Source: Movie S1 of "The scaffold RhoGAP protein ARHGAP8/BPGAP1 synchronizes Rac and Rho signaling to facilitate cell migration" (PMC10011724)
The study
The authors study BPGAP1, a multidomain scaffold protein that acts as a GAP for the small GTPase RhoA and can bind Rac1. They change its level in human breast cancer cell lines and examine cell shape, spreading and movement.

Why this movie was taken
It is the control for a knockdown experiment. MCF7 cells, which express BPGAP1 naturally, were transiently transfected with the empty short-hairpin RNA vector, so BPGAP1 is not depleted, and seeded on dishes coated with rat tail collagen type I. A companion movie shows cells given the hairpin against BPGAP1. Single panel, greyscale transmitted light (it looks like phase contrast; the caption does not say), with no fluorescent marker shown. The printed clock runs from 5 to 50 min; with 10 frames, that is about 5 min per frame. The caption gives a scale bar of 50 µm, but none is obvious in the first and last frames.

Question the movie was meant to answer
How do the shape, edges and position of control MCF7 cells change over time after seeding on collagen, as a baseline for comparison with BPGAP1-depleted cells?

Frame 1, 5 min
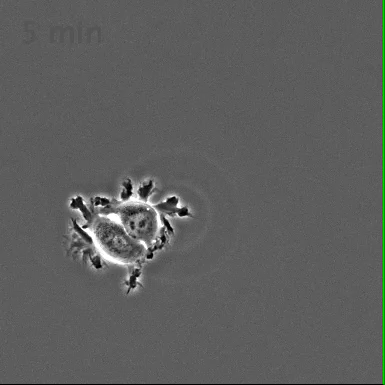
Two MCF7 cells, human breast cancer cells of luminal epithelial type, sit side by side on collagen I and already hold the substrate through many separate protrusions. In such cells collagen-binding integrins, chiefly α2β1, anchor the edge. Rac1 drives branched actin growth that pushes out lamellipodia and ruffles, while RhoA, through ROCK and myosin II, powers contraction and retraction. BPGAP1 switches RhoA off and can bind Rac1, so it could tune the balance between the two locally. Here it should be present at its natural level, and the movie asks how the edge behaves before that balance is disturbed.

The pair is attached but only partly spread: the cell bodies are still thick and rounded, with bright phase halos, and nucleoli show inside the nuclei. Narrow stalks with dark, ragged, fan-like ends radiate around most of the free perimeter, probably ruffling lamellipodia folded thick enough to look dark; some carry fine spikes that could be filopodia or retraction fibres. With protrusions on nearly all sides, neither cell has a clear single front. The cells touch along a shared border with bright gaps, so the contact looks incomplete; they may be recent daughters or neighbours that met. One still frame cannot show which protrusions are extending or withdrawing.

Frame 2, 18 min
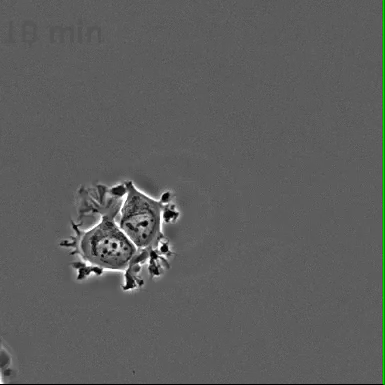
The two MCF7 cells are flattening and tensing their edges while they replace their protrusions. The printed clock looks like 10 min, which fits the 5-min step, so the turnover is probably this quick. Both bodies have lost most of their bright halo and become angular, with smooth, straight or inward-curved edges strung between protrusions, as expected if actomyosin pulls between adhesion sites. Nuclei and nucleoli are much clearer, consistent with thinner cells, though focus may contribute.

The upper cell's two top fans and long forked arm are gone, leaving pointed corners and short, dark, ruffle-like tips. The lower cell now appears to reach past its neighbour through a narrow neck ending in a broad, pale, ribbed fan, probably a thin lamellipodium. Rac-driven extension and RhoA-driven retraction thus seem to act side by side, without one dominant front.

The pair's overall reach and position have barely changed. The shared border is straighter, but a gap remains at its upper end.

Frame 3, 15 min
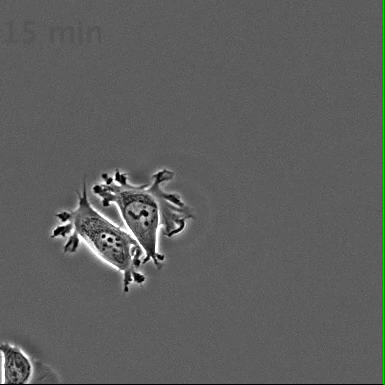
Both MCF7 cells are breaking their all-round symmetry: within about 5 min (the clock reads 15 min, confirming 10 min for the previous frame) they lengthen and restrict protrusions largely to their ends. The lower cell becomes a spindle with smooth, bright-edged flanks. Its ribbed fan is gone, leaving a tapered spike with thin filaments, probably retraction fibres still stuck to collagen. The upper cell becomes a wedge, with a narrow tail opposite a broad end bearing clubbed ruffles and a new pale, ribbed sheet with a dark, probably folded rim. This suggests Rac-driven extension at the broad end and RhoA-myosin contraction along the flanks and tail, though neither activity is measured.

The upper nucleus shifts by over a third of its width toward the broad end, away from the tail, while the lower nucleus stays almost in place. The upper cell is therefore starting to carry its body along its new axis, whereas the lower one only reshapes. The cells have parted along the upper half of their border, so their junction was probably weak. A third cell has moved further into view behind a thin lamella.

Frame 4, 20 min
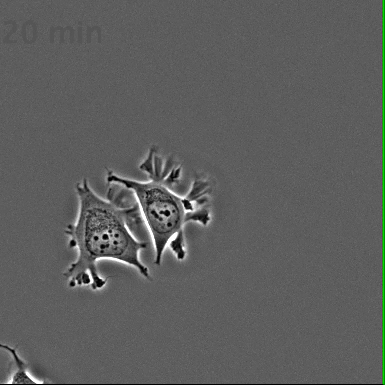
The two MCF7 cells come apart, the upper cell by moving and the lower one mainly by spreading. The upper nucleus shifts by about 60% of its own width away from the neighbour, toward the side that carried the ribbed sheet. The lower nucleus moves less, and in the opposite direction, so this is not stage drift. Fresh ribbed fans and dark-tipped stalks now crowd the upper cell's far side, probably Rac-driven lamellipodia pulling on new collagen adhesions. Its near flank stays taut and smooth between a thin arm and the tapered tail, as expected of a contracting rear still anchored at two points.

The lower cell's spindle shape did not last, so my symmetry-breaking reading holds only for the upper cell. It has widened into a flat, many-cornered shape with concave edges, and faint curved sheets, probably its lamella, reach into the new gap. The wider separation supports a weak junction; contact-triggered repulsion is possible but unproven. The third cell has withdrawn its lamella and most of its body from view, leaving a thin, branched process.

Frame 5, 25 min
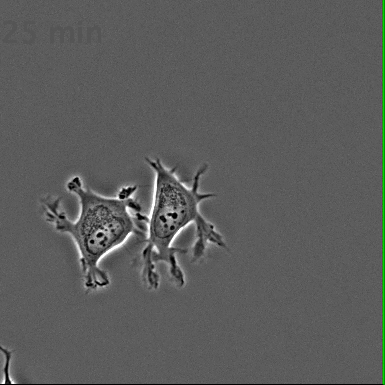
The upper MCF7 cell switches its active edge instead of continuing its run. The ribbed fans that led it at 20 min have collapsed into thin spikes, probably retraction fibres or stiff remnants, and its nucleus moves only about a quarter of its width. The tapered tail has broadened and put out two long, ragged protrusions, with a branched one beside them. My "contracting rear" reading therefore described a brief state: extension, probably Rac-driven, can start where the edge was retracting minutes earlier.

The lower cell also trades adhesions. It pulls in its long corner nearest the neighbour's tail, leaving a taut, bright flank as expected of RhoA-myosin contraction, and extends a new ragged arm on its opposite side. Dark, folded ruffles replace its pale sheets in the gap, and some appear to touch the neighbour's flank. This renewed contact weakens the case for lasting contact repulsion. The third cell withdraws further, leaving a thin process in view.

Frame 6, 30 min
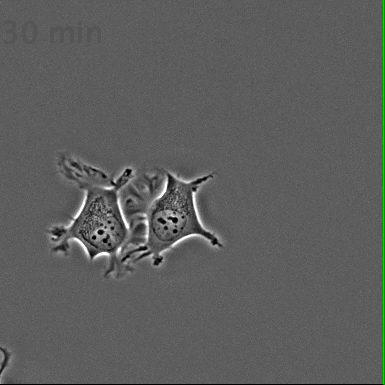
The two MCF7 cells now bridge the gap between them by extending their edges rather than by moving together: the nuclei shift by only about a tenth of their width. Pale, ribbed sheets, probably thin Rac-driven lamellipodia, fill much of the gap and appear to touch both flanks. Overlapping edges hide which cell owns each sheet, and a stable cadherin junction cannot be inferred. The parting of edges at 20 min was therefore temporary, although the nuclei stay about as far apart, which argues further against lasting contact repulsion.

The upper cell has lost the two long protrusions from its former tail, keeping only a dark knob there, so they lasted less than 10 min. Its far-side extensions are reduced to two tapered arms joined by smooth, inward-curved edges, consistent with actomyosin tension between remaining adhesions. Its nucleus rounds up from a wedge, probably because the cell squeezes it less along its length.

The lower cell does not turn wholly inward. It pulls in its looped bottom ruffle and shortens its side arm, but opens a broad, ribbed fan from its upper corner that reaches outward, away from the neighbour. Edges turn over far faster than the cells travel.

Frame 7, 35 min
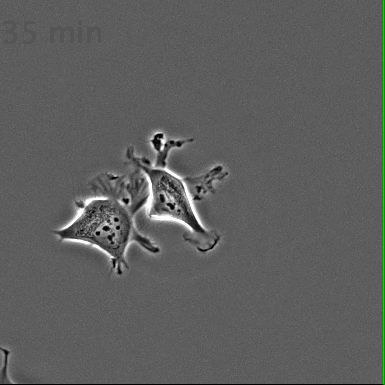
The upper MCF7 cell moves its body again, while the sheets that bridged the gap at 30 min vanish from its lower part but persist in its upper part. Its nucleus shifts by roughly half its width toward newly extended stalks, one with a dark, rounded head and a beaded branch. The trailing flank has pulled in, losing its dark knob and leaving a sharp corner with smooth edges. The narrower body, brighter halo and narrowed nucleus with a less distinct outline suggest contraction and thickening, probably by RhoA-driven myosin, though focus may contribute. Yet its far-side arms now end in a ribbed fan and a thin sheet with a dark, probably folded rim, so probable Rac-driven extension resumes at several sites rather than one front.

The lower cell's nucleus moves little, but its edge is rebuilt. It loses the broad outward fan, replaces its ruffled side arm with a taut point and pushes a blunt finger into the lower gap. Ribbed sheets and a dark strut still span the upper gap. The nuclei remain about equally far apart, so the upper cell shifts alongside its neighbour rather than clearly fleeing contact.

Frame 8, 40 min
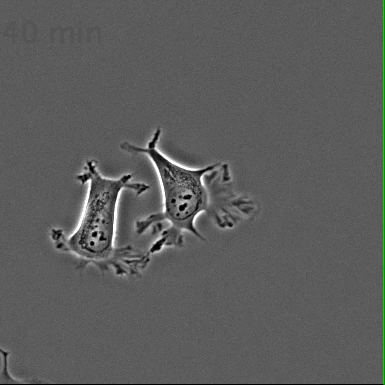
The two MCF7 cells pull apart, and both bodies now move. The upper nucleus shifts by about half its width toward its far side and the lower one by a similar distance the opposite way, so stage drift cannot explain it. The sheets and strut across the upper gap are gone, leaving smooth, inward-curved facing flanks, probably contracted by RhoA-driven myosin. My note that the upper cell was not clearly fleeing contact now looks premature: repulsion after the 30-min contact is possible again. Yet new ruffles at the cells' lower ends nearly meet, so contact does not silence every nearby edge.

The upper cell opens a broad, ribbed fan, probably a Rac-driven lamellipodium, on the side its nucleus moves toward, and loses its round-headed stalk. Its nucleus becomes rounder and clearer, consistent with flattening. The lower cell becomes a column, its nucleus settling at the end with the widest ruffles. Both keep protrusions at several corners, so polarity remains partial.

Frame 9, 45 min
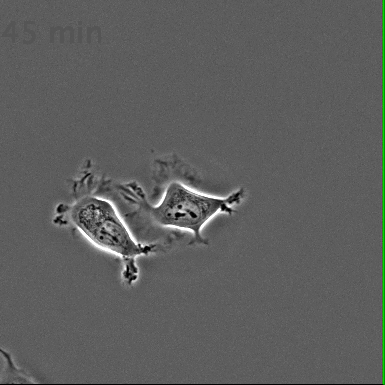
The two MCF7 cells partly reverse their separation. Each collapses its broadest lamellipodium, and the upper cell extends into the gap again: a pale sheet with a ribbed, folded rim, probably Rac-driven, spreads toward the neighbour and appears to reach its flank. The lower nucleus shifts by about 40% of its width toward the neighbour while the upper one moves little, so the repulsion I reopened at 40 min again fails to last.

The lower cell also swaps ends. Its widest ruffles shrink to two dark stubs on a tapered end, while the opposite end, which already held the granular cytoplasm, broadens and gains ribbed fans that do not face the neighbour. Its nucleus, already narrow in the column at 40 min, now looks more elongated and streaked, perhaps wrinkled by compression in the narrow body. The upper nucleus also narrows as its own body does. The upper cell pulls in its long arm, yet a faint ribbed sheet occupies that side. Thick halos and smooth flanks fit RhoA-myosin contraction of both bodies alongside local extension. The third cell's thin lamella comes further into view.

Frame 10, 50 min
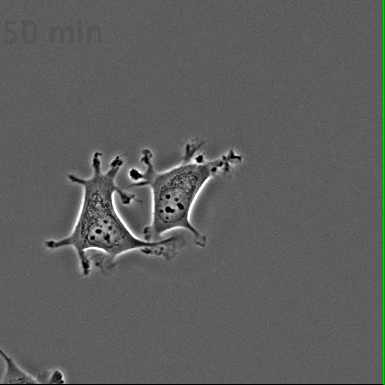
Both MCF7 cells re-spread their bodies while their broad sheets give way to narrow, dark-tipped stalks. The lower cell relaxes from a narrow, smooth-sided oval into a many-cornered shape with inward-curved edges, as expected when actomyosin pulls between several collagen adhesions. Its nucleus becomes rounded and clear with compact nucleoli, which supports reversible squeezing at 45 min, though focus may contribute. The end swap I described then was brief: the nuclear end is wide again and sends a long arm, tipped by a ribbed sheet, past its neighbour's lower edge.

The upper cell loses its sheet in the gap and its pale outer fan, leaving stalks with dark heads, probably folded, retracting ruffles. Its nucleus rounds up too and shifts by over a third of its width, mostly toward the neighbour, while the lower nucleus moves little. The third cell advances a thicker body and a dark ruffle.

The control baseline is thus rapid, many-sided edge turnover with small, reversing nuclear movements, consistent with local Rac1–RhoA cycling, but BPGAP1's role needs the knockdown comparison.

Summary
MCF7 cells on collagen shape themselves by balancing edge extension against contraction. In other cells, Rac1 activity rises before edges protrude and RhoA activity before they retract (PMC8942371), though RhoA can also be active in protruding edges (PMC4766498). BPGAP1 could tune this balance, but no molecule is visible here. At 5 min two thick, rounded cells held the substrate through many protrusions. By 10–15 min their nuclei were clear, as expected if they flattened (focus may add to this), and their edges were taut between protrusions. The upper cell began to shift at 15 min, moved off at 20 min, then switched its active edge at 25 min. Thin sheets bridged the gap between the cells at 30 min, partly persisted at 35 min, disappeared as both nuclei moved apart at 40 min, and partly returned at 45 min. At 50 min both cells were many-cornered, with dark-tipped stalks. Many individual fans and arms lasted only one or two frames. The upper nucleus ended about one width from its start and the lower about 0.4 of a width, so edges turned over much faster than the cells travelled.

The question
The movie answers the question partly. Control cells change from thick and rounded (5 min) to angular with taut edges (10–30 min), and then alternate between narrowed and spread shapes (35–50 min). Their edges extend and retract at several sites, best seen at 15, 25, 30 and 40 min, and no front persists. Position changes modestly: the nuclei separate until 25 min, hold roughly steady until 35 min, jump apart at 40 min and partly close by 50 min, yet stay farther apart than at the start. Only two cells are fully followed, at 5-min intervals, and time since seeding is unknown. In the BPGAP1-hairpin companion, one well-spread cell instead keeps a broad, thin, continuous lamella, which later lies mostly on one side; a second stays rounded until about 30 min, and a third at the edge carries ragged stalks like these controls. So few cells cannot establish an effect of BPGAP1.

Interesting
First, granular cytoplasm stays mostly on the same side of each nucleus from 15 to 50 min, in both cells, while edges change repeatedly. Organelles may keep an internal axis that does not set protrusion direction. I am moderately sure of the pattern but unsure of its meaning. Labelling Golgi, centrosome and mitochondria during live imaging would test it.

Second, the neighbours touch and part repeatedly (20, 30, 40, 45 min) without visibly sealing a junction. Adhesion may be immature after seeding, or contact may trigger brief retraction. The separations are clear, but true membrane contact is less so. E-cadherin imaging with membrane labels, and isolated cells as controls, would distinguish these.

Third, each nucleus narrows when its cell body narrows and rounds again when it spreads: the lower at 15 and 40–45 min, the upper at 35 and 45 min. Contraction may squeeze the nuclei reversibly. I am moderately sure of the outline changes, but less sure of the streaks in the lower nucleus at 45 min, because focus could contribute. Three-dimensional imaging of a labelled nuclear envelope, with and without ROCK or myosin II inhibition, would test this.

